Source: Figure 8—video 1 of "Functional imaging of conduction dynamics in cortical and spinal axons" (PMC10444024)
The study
The authors grow rat embryonic cortical neurons and spinal motor neurons, in separate cultures, on chips with 26,400 microelectrodes (17.5 µm pitch). They reconstruct the shape of single axons from extracellular action potentials (APs) alone, without dyes, and compare the two cell types.

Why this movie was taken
It shows AP waveforms read out along one chosen axonal path in one cortical neuron (left) and one motor neuron (right). This is electrical data, not microscopy. Grey background: spontaneous activity of that neuron, averaged over many APs and mapped across the electrodes. White lines: reconstructed axon; black-filled circle: soma. Along the chosen path, colour gives average AP amplitude (black -5 µV to yellow 0 µV). The middle boxes collect the waveforms from each path, cortical on the left and motor on the right; upper and lower boxes have different voltage bars (10 and 100 µV). Waveform time axis about 0 to 6 ms. Map scale bars 200 µm. No clock is printed; related movies use 50 µs steps, not stated for this one.

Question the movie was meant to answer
How do the size and timing of the AP waveform vary along an axonal path in each cell type?

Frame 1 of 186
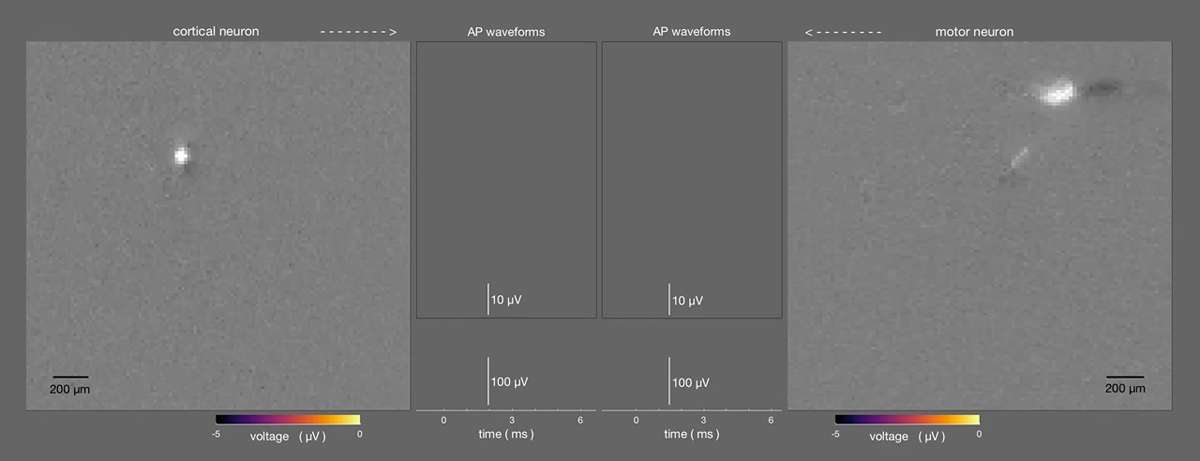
Each neuron here fires spontaneously, and the microelectrodes beneath it record the currents crossing its membrane. In neurons generally, sodium channels packed in the axon initial segment start the action potential, which then regenerates along the axon as each active patch depolarizes the next. Where sodium rushes in, the extracellular potential dips; where current flows back out, it rises. Initial-segment signals are typically the largest and earliest (PMC5633342), whereas a thin unmyelinated axon gives only microvolts, so spikes must be averaged to reveal it. The experiment will follow one axonal path in each cell and ask how AP size and arrival time change with distance, and so how cortical and motor axons differ in conduction.

At this moment the averaged activity is confined to a few sites. The cortical neuron shows one compact bright spot, under 100 µm wide, probably at its soma or initial segment. The motor neuron has a longer bright patch beside a dark one, and a smaller bright-dark pair a few hundred micrometres away. If bright means positive, these pairs are neighbouring current sources and sinks, and the smaller one may be outward current drawn through the axon before the spike reaches it, or a separate signal in a neurite. No axon outline, marked soma or waveform is displayed yet, so conduction cannot be judged.

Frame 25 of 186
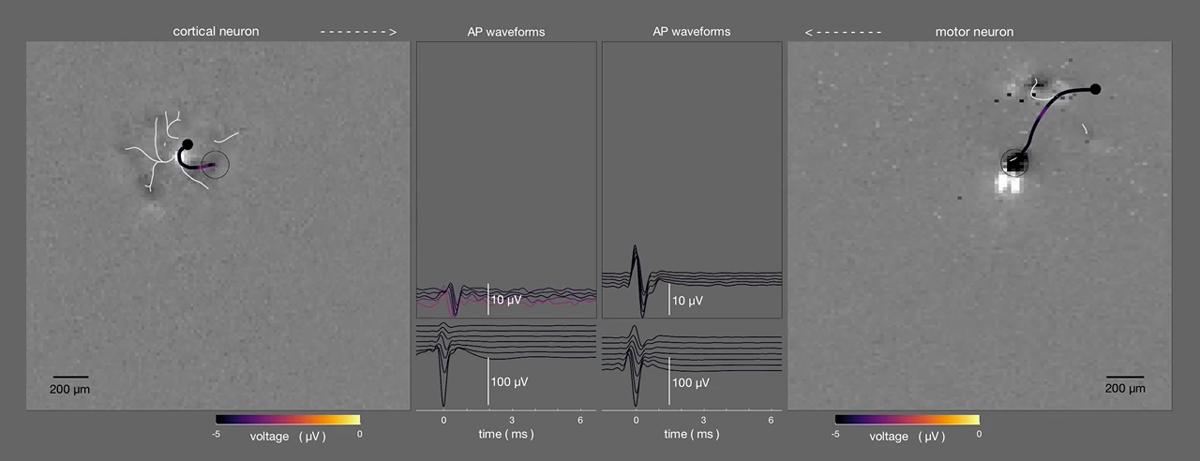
The action potential leaves each initial segment and travels down the axon, so the reconstruction lengthens as it is invaded, not because it grows. Beside each soma, the early positive patch turns strongly negative: current drawn outward ahead of the spike gives way to sodium entry. The first waveforms dip by roughly 75–100 µV; within a few hundred micrometres they shrink to about 5–10 µV and arrive 0.3–0.5 ms later.

The cortical spike has covered about 320 µm of the chosen path and already spread into several branches. The motor spike has covered about 650 µm, roughly twice as fast. Its signal weakens midway, then recovers into a strong sink with a source just ahead; a thicker axon, more sodium channels or closer contact with the electrodes could explain this. That distal site stayed positive until the spike arrived, which favours outward current ahead of the front over a separate AP.

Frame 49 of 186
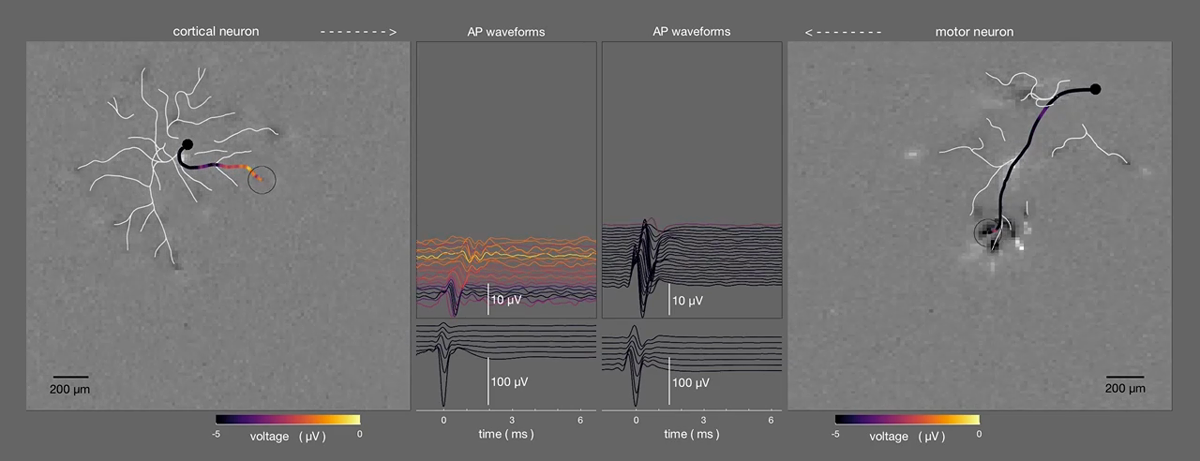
Both neurons' spikes are now moving from a main axon into finer branches, and AP size changes with them. Along the chosen cortical path the AP front advances about 300 µm and its waveform fades from about 5 µV to 1–2 µV, arriving near 1.3 ms. A thinner axon passing less sodium current would do this; poorer contact with the electrodes could too.

The motor trunk carries its spike about 430 µm, with dips near 10 µV, a source ahead of the sink and a positive phase following, probably potassium outflow during repolarization. Side branches leave the trunk on the way and carry small source–sink pairs of their own, so the spike invades them as well. At the trunk's end the single source breaks into several patches as the current divides among daughter branches, and the last trunk and first daughter waveforms, near 1.1 ms, are already down to a few microvolts.

The motor front again outruns the chosen cortical one. However, a sister cortical branch gained roughly 450 µm, so speed also differs between branches of one neuron.

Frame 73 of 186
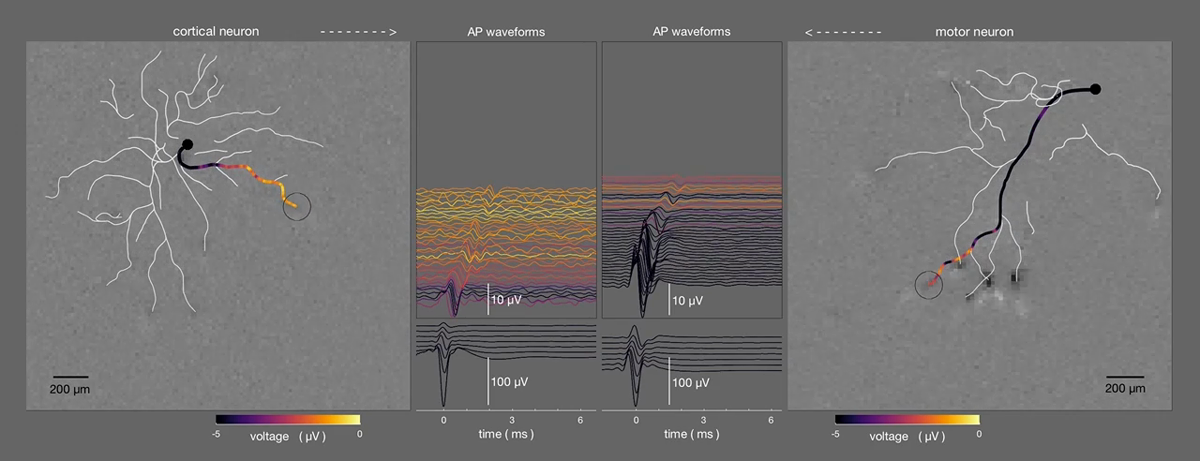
The motor spike has left its trunk for a thin daughter branch, and its signal and speed both fall. The front advances about 450 µm, some 260 µm in the first half and 190 µm in the second. A thinner axon has higher axial resistance and should conduct more slowly. Its waveform shrinks to a microvolt or two, recovers to the top of the amplitude scale over a short stretch, then weakens again. That patchiness is more likely to reflect varying contact with the electrodes, local swellings or uneven sodium-channel density than a failing spike, since propagation continues. Sister branches keep their own sinks, so the spike invaded them too.

The chosen cortical branch gains roughly 280 µm, slowly at first (about 120 µm) and then faster (about 160 µm), so by the end the motor front has lost nearly all its advantage in speed. The cortical waveforms are only 1–2 µV, close to the averaged noise. The newest waveforms in both cells arrive slightly after 2 ms, which supports a shared time step. By then the motor path is about 1.7 times as long, so its average conduction is faster, mostly thanks to the trunk.

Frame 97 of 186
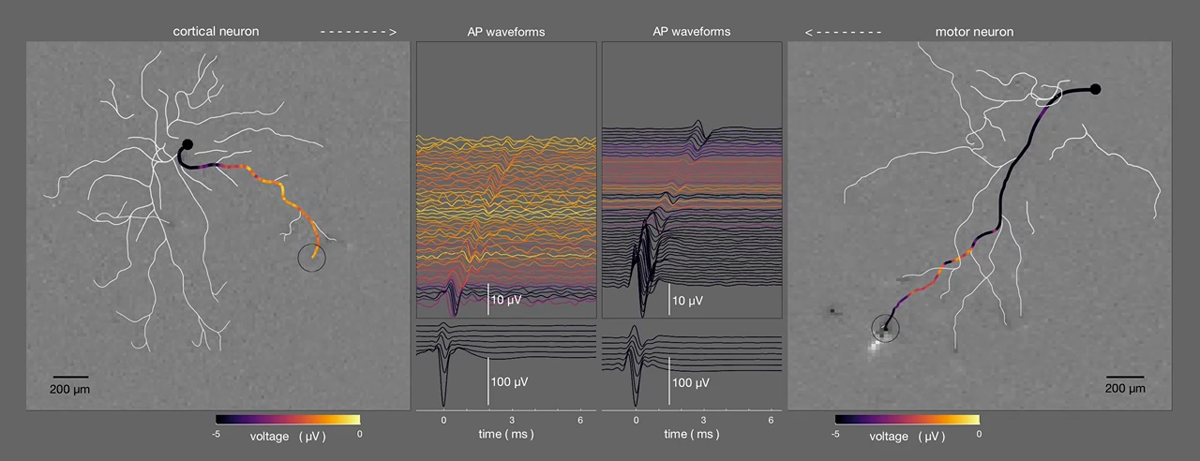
Both spikes now travel at nearly the same speed, so the motor neuron's remaining lead comes from its trunk. Each front adds roughly 340 µm as arrival times go from just over 2 ms to about 3 ms, or about 0.3–0.4 m/s in each.

Speed and amplitude come apart in the motor branch. Its waveforms grow to the scale's 5 µV limit, with a source strengthening ahead of the sink, yet the front does not accelerate. Closer electrode contact or clustered sodium channels could enlarge the signal; an approaching branch point or ending could also concentrate outward current there.

The chosen cortical waveforms recover to about 2 µV, then fade again after a side branch leaves, perhaps because the axon thins. Some motor sister branches lose their sinks, so their spikes have probably reached the tips or fallen below noise, while others still lengthen. A small isolated sink appears to one side of the motor front, where no axon is traced; it stays in place rather than travelling, and may mark an unreconstructed branch.

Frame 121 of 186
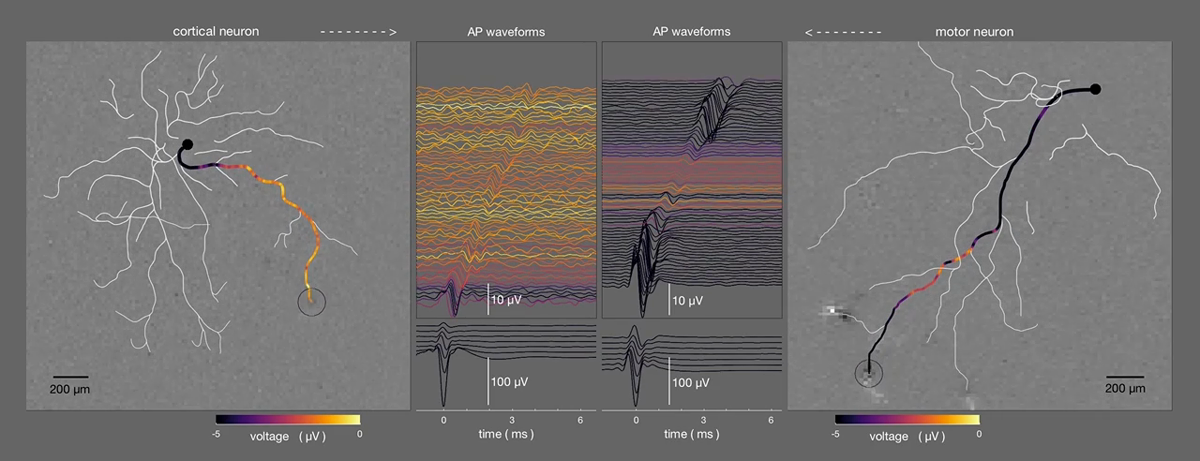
The motor spike has divided again and now slows in its daughters. The isolated sink beside the earlier front turns out to lie on the course of a branch, which leaves the chosen path near that front and is now traced toward it. There the sink gives way to a strong source as a travelling sink follows along the branch, consistent with outward current gathering ahead of the spike or at an ending. Because the site was negative well before this, another unreconstructed neurite may also pass there.

The chosen motor waveforms first grow to about 8 µV, then shrink to 2–3 µV beyond the branch as the source ahead fades. Extra current drawn by the approaching branch point may therefore explain part of the earlier strengthening.

Both fronts gain roughly 270 µm while arrival times reach about 4 ms, so both conduct at about 0.25–0.3 m/s. The cortical waveform nearly vanishes locally, then returns at about 2 µV with a later arrival. Conduction clearly continued through the quiet stretch, so poor electrode contact is the likelier cause.

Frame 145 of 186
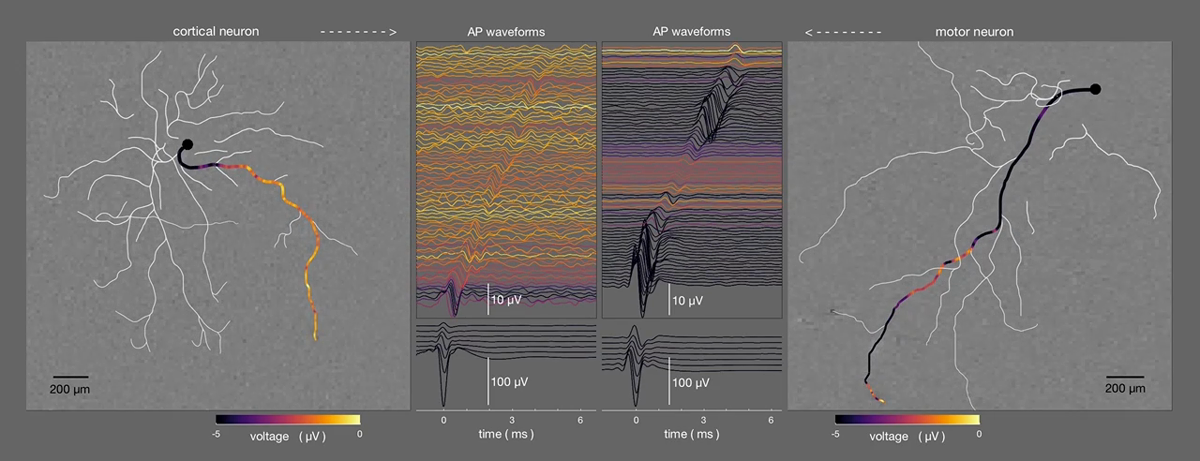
Both spikes have now run to the end of their traced paths, the motor spike shortly before the cortical. The last motor stretch, roughly 180 µm, loses most of its signal: dips fall from about 2–3 µV to 1 µV or less, and the final waveform, near 4.5 ms, is mainly a positive peak. At a closed axon tip, current can only leave through the terminal membrane, so a source-dominated waveform would fit an ending. The path also stops close to the map's edge, so the axon might instead continue off the array, as a sister branch does, whose source and sink run right up to the edge.

In the motor side branch, the strong source turns into a sink that shrinks but is still visible at the traced tip, so the spike did invade it. A faint source has then appeared roughly 170 µm past that tip. The spike has probably entered an untraced continuation, so the tip need not be a true ending.

The cortical spike adds about 190 µm at 1–2 µV before sinking into noise, so its true ending is uncertain. Over whole paths, motor conduction averages roughly 0.5 m/s against 0.35–0.4 m/s in the cortical neuron.

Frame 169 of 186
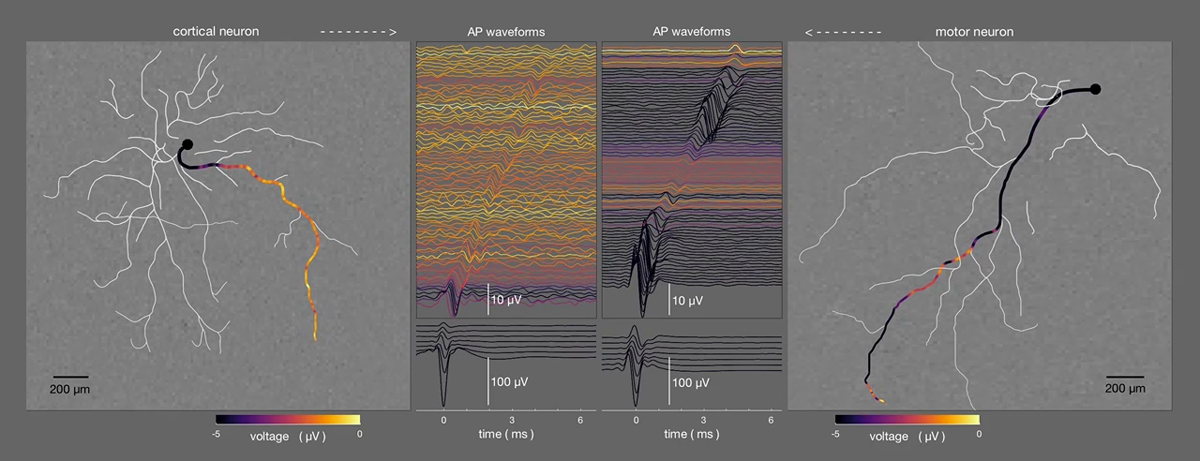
Both neurons are electrically quiet along their chosen paths, and no new waveform or traced stretch appears. No wave runs back from either axon's end. Sodium channels just behind a spike are generally inactivated, which keeps conduction one-way and explains why a spike reaching an ending dies out.

The last visible activity belongs to the motor side branch. A small sink lingers at its traced tip, while the faint source about 170 µm beyond turns into a sink; both fade into noise about 0.7 ms after the chosen paths end. A source followed by a sink at a more distant site is what a passing spike would give, so the branch probably continues past its tracing, with a signal too weak to reconstruct.

The finished paths show that amplitude does not simply fall with distance: the motor signal weakens in mid-path and recovers strongly before falling again, whereas the cortical one fades early and stays at a few microvolts or less. Arrival times still increase along both, so small signals do not mean failed conduction.

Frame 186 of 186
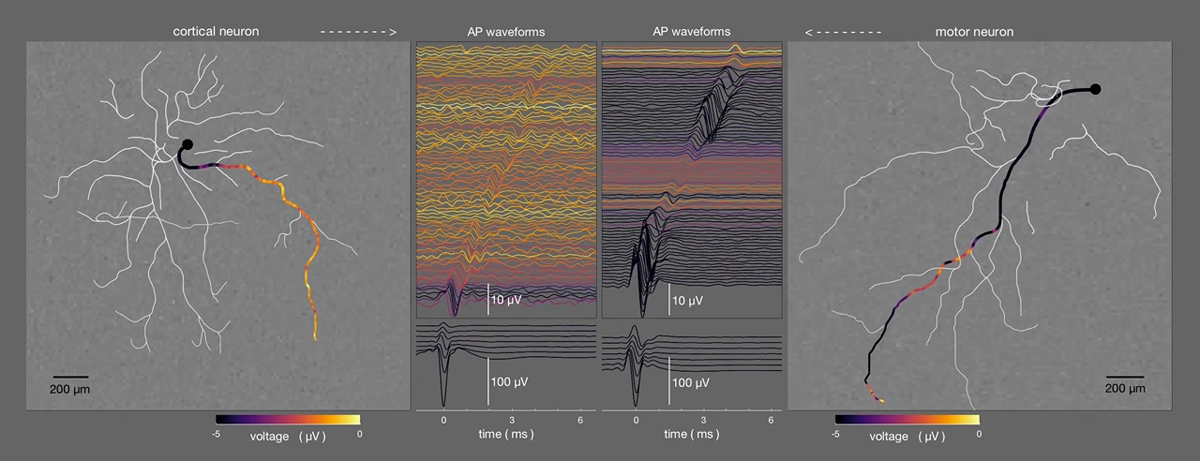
Both neurons stay quiet to the end: no new sink, source or returning wave rises above the flickering background, and the small sink at the tip of the motor side branch has not come back. The single spike has therefore run its course in every branch where it could be detected. Because these maps average many spikes, presumably aligned to the AP near the soma, the silence means only that nothing follows each AP at a fixed delay. Irregularly timed firing would average away, and slow potassium currents or ion pumping restoring the membrane could be too weak to detect.

The completed waveforms are unchanged, so the contrast stands: the motor axon carries larger signals along much of its path and gains its speed mainly in the trunk, while the cortical axon conducts with far smaller ones. With one neuron of each type, this illustrates a difference but cannot establish it.

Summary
In each neuron, an action potential starts near the soma and regenerates along the axon. Sodium entry makes a negative sink, with outward current making a source ahead. The traced outline lengthens as the spike invades the axon, not by growth. Near the somas, waveforms dip by roughly 75–100 µV around 0 ms. A little after 1 ms (frame 49) the motor spike has run roughly 1.1 mm down a strongly signalling trunk, entering side branches on the way, and is dividing into daughters, while the chosen cortical axon already gives only 1–2 µV. From about 2 to 4 ms (frames 73–121) both conduct at similar speeds, roughly 0.25–0.4 m/s. The motor signal weakens after the trunk, then recovers; the cortical one stays near 1–2 µV. The chosen paths finish near 4.5–5 ms (frames 135–139), after roughly 2.3 mm in the motor and 1.7 mm in the cortical neuron. A motor side branch stays active slightly longer, with a faint source then sink beyond its traced tip; then both are quiet, with no returning wave.

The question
For these two cells the movie answers clearly; for the cell types, only partly. Amplitude falls steeply beyond the soma in the cortical neuron, then fluctuates around 1–2 µV (frames 49–145). In the motor neuron it is about 10 µV in much of the trunk, drops to a few microvolts or less as the trunk divides, rises to about 8 µV, and falls again toward the end (frames 37, 49, 105 and 145). Arrival times increase along both paths. Average conduction is about 0.5 m/s in the motor axon and 0.35 m/s in the cortical; the difference arises mainly in the trunk. Other rat cortical axons, stimulated electrically, averaged about 0.7 m/s (PMC5633342), so this cortical path is rather slow. These are my estimates, one neuron per type, and electrode contact also affects amplitude.

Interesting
1. The distal motor axon regains a large signal without conducting faster; it even slows (frames 85–121). Clustered sodium channels, a swelling, a nearby branch point or tighter electrode contact could explain this. The dissociation is fairly certain, its cause is not. Sodium-channel immunostaining and electron microscopy on the same chip would separate these.

2. A sister cortical branch gained about 450 µm while the chosen branch gained 300 µm (frames 25–49). Branches of one axon may set different delays, perhaps through diameter. I am moderately confident, since the tracing may be incomplete. Measuring branch velocity against diameter by super-resolution imaging would test it.

3. Tracing can stop before the axon does. A source then a sink appear about 170 µm past the traced tip of a motor side branch (frames 137–161), so that tip is probably not an ending. The last chosen motor waveform is mainly positive, which could mark a closed tip with few active sodium channels, or an axon leaving the array. I am unsure. Imaging both endings with a membrane dye and locally puffing tetrodotoxin there would help: a passive ending should keep its positive peak.

